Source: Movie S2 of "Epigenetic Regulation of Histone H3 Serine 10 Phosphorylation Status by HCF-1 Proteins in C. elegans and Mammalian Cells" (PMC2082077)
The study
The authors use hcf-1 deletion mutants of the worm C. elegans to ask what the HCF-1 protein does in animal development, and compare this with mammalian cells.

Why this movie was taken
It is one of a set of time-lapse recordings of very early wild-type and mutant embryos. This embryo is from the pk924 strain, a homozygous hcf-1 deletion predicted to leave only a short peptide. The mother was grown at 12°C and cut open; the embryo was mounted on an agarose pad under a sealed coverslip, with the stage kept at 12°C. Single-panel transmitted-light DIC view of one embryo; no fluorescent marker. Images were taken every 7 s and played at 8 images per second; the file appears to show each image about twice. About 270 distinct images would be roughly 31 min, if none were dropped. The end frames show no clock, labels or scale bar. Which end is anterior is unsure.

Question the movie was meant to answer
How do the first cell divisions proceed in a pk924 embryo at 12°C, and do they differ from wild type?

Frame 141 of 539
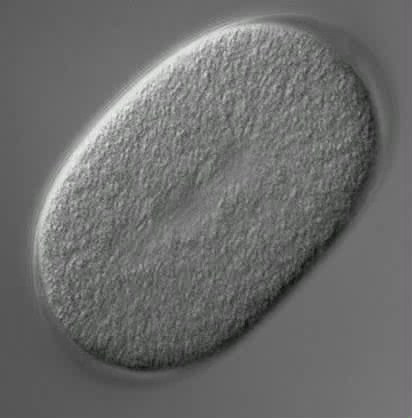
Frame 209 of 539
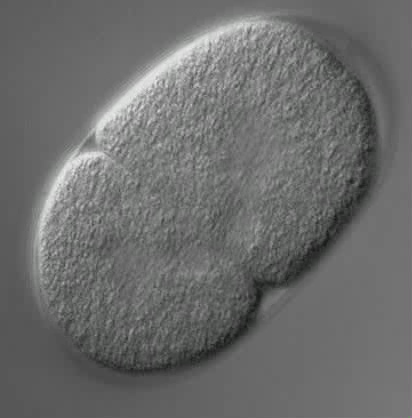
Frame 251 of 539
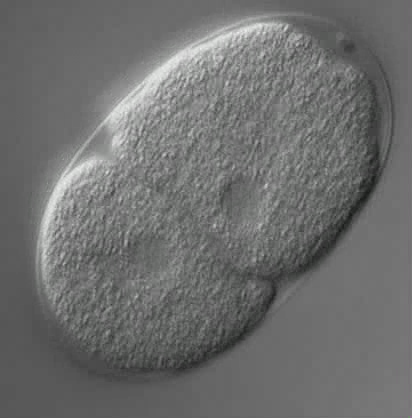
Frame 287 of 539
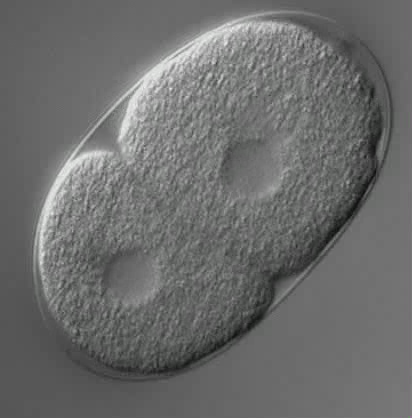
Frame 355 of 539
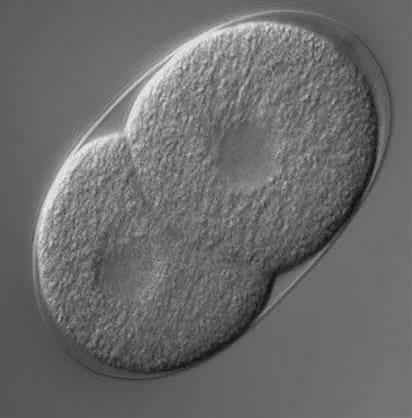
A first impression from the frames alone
The first telophase spindle folds into a V and the daughter nuclei re-form off-axis beside the late-closing furrow. Seen: one side of the zygote furrows first. The granule-poor midzone bends toward the opposite cleft, and the AB and P1 clear regions become two arms meeting near that cleft. The AB nucleus then stands out close to the late cleft before moving to mid-cell. Known: one-sided ring closure is normal in wild-type zygotes, and the paper's wild-type embryo also starts on one side, but earlier comparison found no visible sideways push of its midzone. Inference: an unusually eccentric ring may drag the midzone, or the midzone may be weak and easily bent. This matters because the paper's other pk924 embryo has a first furrow that regresses, so this could be a mild form of the same weakness. A ring tilted to the focal plane could produce the same picture.

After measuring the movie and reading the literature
Cleavage furrow pushes first worm spindle sideways
In one hcf-1 mutant worm embryo the first cleavage furrow cuts in mainly from one side, and as it does so the middle of the dividing spindle bends towards the other side and one new nucleus forms off-centre; the authors already pointed this out with an arrowhead in their Figure 5.

First, what is missing. One mutant embryo shows the V; one other mutant embryo and one wild type do not. No DNA, microtubule or ring label exists, so cause cannot be tested. Nuclear offset alone does not separate this embryo from wild type: wild-type AB sits 0.16-0.20 of a width off my fitted axis, in a tilted cell, against 0.11 here.

The bent spindle itself is real. The granule-poor band joining the poles is straight until about frame 175 (169-174 deg). As the upper-left furrow cuts in, the middle of the band moves towards the late-closing side. The angle falls to 150 deg at frame 190 and 111 at 210, and the midzone is displaced by up to 0.19 of embryo width, while the poles stay within about 0.05 of a width of the axis. A membrane line from the leading side reaches about mid-cell by frames 190-195, while the lagging side shows only a shallow dent. A slanted straight spindle would not project as a V, and the focus jump at 248-251 comes later.

The AB nucleus then appears 0.11 of a width off-axis and near the division plane, and recentres by frame 306. The P1 nucleus is hardly off-axis, so the first reader's 'daughter nuclei' should read 'AB nucleus'.

The same tracing gives 161-176 deg during wild-type ingression, where furrows enter from both sides. In the other mutant embryo the second attempt stays at 163-174 deg over frames 471-505; its first attempt collapses and cannot be read. The V is therefore seen in 1 of 4 events, and the suggested link to furrow regression is not supported. One-sided furrowing is itself normal in wild-type zygotes.

The most likely explanation is that a one-sided furrow carried the midzone across this cell. Timing and contact are seen; force is inferred. Pole separation matches wild type, but an AB nucleus near the furrow and apart from its pole zone leaves the authors' segregation reading open.

The source paper reports the event. It says the daughter chromosomes 'were pushed to one side of the embryo by the first division cleavage furrow', which normally does not happen, and ranks this movie as mild. Figure 5B h' marks the vertex with an arrowhead; panels A and C give the comparisons. The finding rediscovers the authors' point, and only measurement is added.

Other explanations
1. Authors' reading, chromosomes not segregated before the furrow passes. For: AB nucleus forms near the plane and apart from its pole zone. Against: pole separation 0.43 of length at 175, like wild type 0.40-0.44; one nucleus per daughter. Untested: no DNA label. About 40%; compatible with the furrow push.
2. Weak midzone. For: it folds. Against: the other pk924 embryo's midzone stays straight at its second attempt. Needs a stiffness test. About 15%.
3. Ordinary variation or mounting compression. For: unilateral furrowing is normal in wild-type zygotes, and only 1 wild-type embryo is filmed. Against: that one is straight. About 45%.
4. Straight spindle seen obliquely, or focus change. Against: a straight line projects straight, and focus was steady while the V formed. A focal section that cuts a three-dimensional curve is still possible, but that is still a bend. Under 5%.
1-3 can be true together.

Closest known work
PMC2082077 (opened): same embryo and same event, described as a furrow push and ranked mild against S3. What is left as new is only measurement: poles fixed, angle to 111 deg, AB alone off-axis, recentring, and a straight midzone in S3's second attempt.
PMC12013513 (opened in part): one-sided furrowing is normal in zygotes and depends on anillin; no midzone displacement in the passages read.
PMC10709429 (opened in part): measures ring eccentricity in zygotes; no bent spindle in the passages read.
PMC4557309 (abstract only): central-spindle resilience.

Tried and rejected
Tests the causal claim needs and that cannot be run: many embryos per genotype, DNA and tubulin label, end-on ring imaging.
Results against or unclear: S3 second attempt has no V; S3 first attempt's 125-138 deg is on a breaking-up clear zone; wild-type values of 156, 135 and 134 deg at 247-255 come from the path running along the closed membrane; P1 nucleus is not off-axis; wild-type AB nucleus sits at 0.16-0.20 of a width off my fitted axis, larger than the mutant's 0.11, in a cell whose spindle was already tilted (AB pole 0.10-0.13 off), so nuclear offset alone does not separate mutant from wild type. Wild-type AB nucleus detection failed at four frames (301, 311, 321, 341). The wild-type end card says 5 s per image, but Figure 5A times fit 7 s.
Rejected: repeated frames, focus jump as source of the V, slanted straight spindle. Numerical furrow depths were not obtained; asymmetry is read by eye.

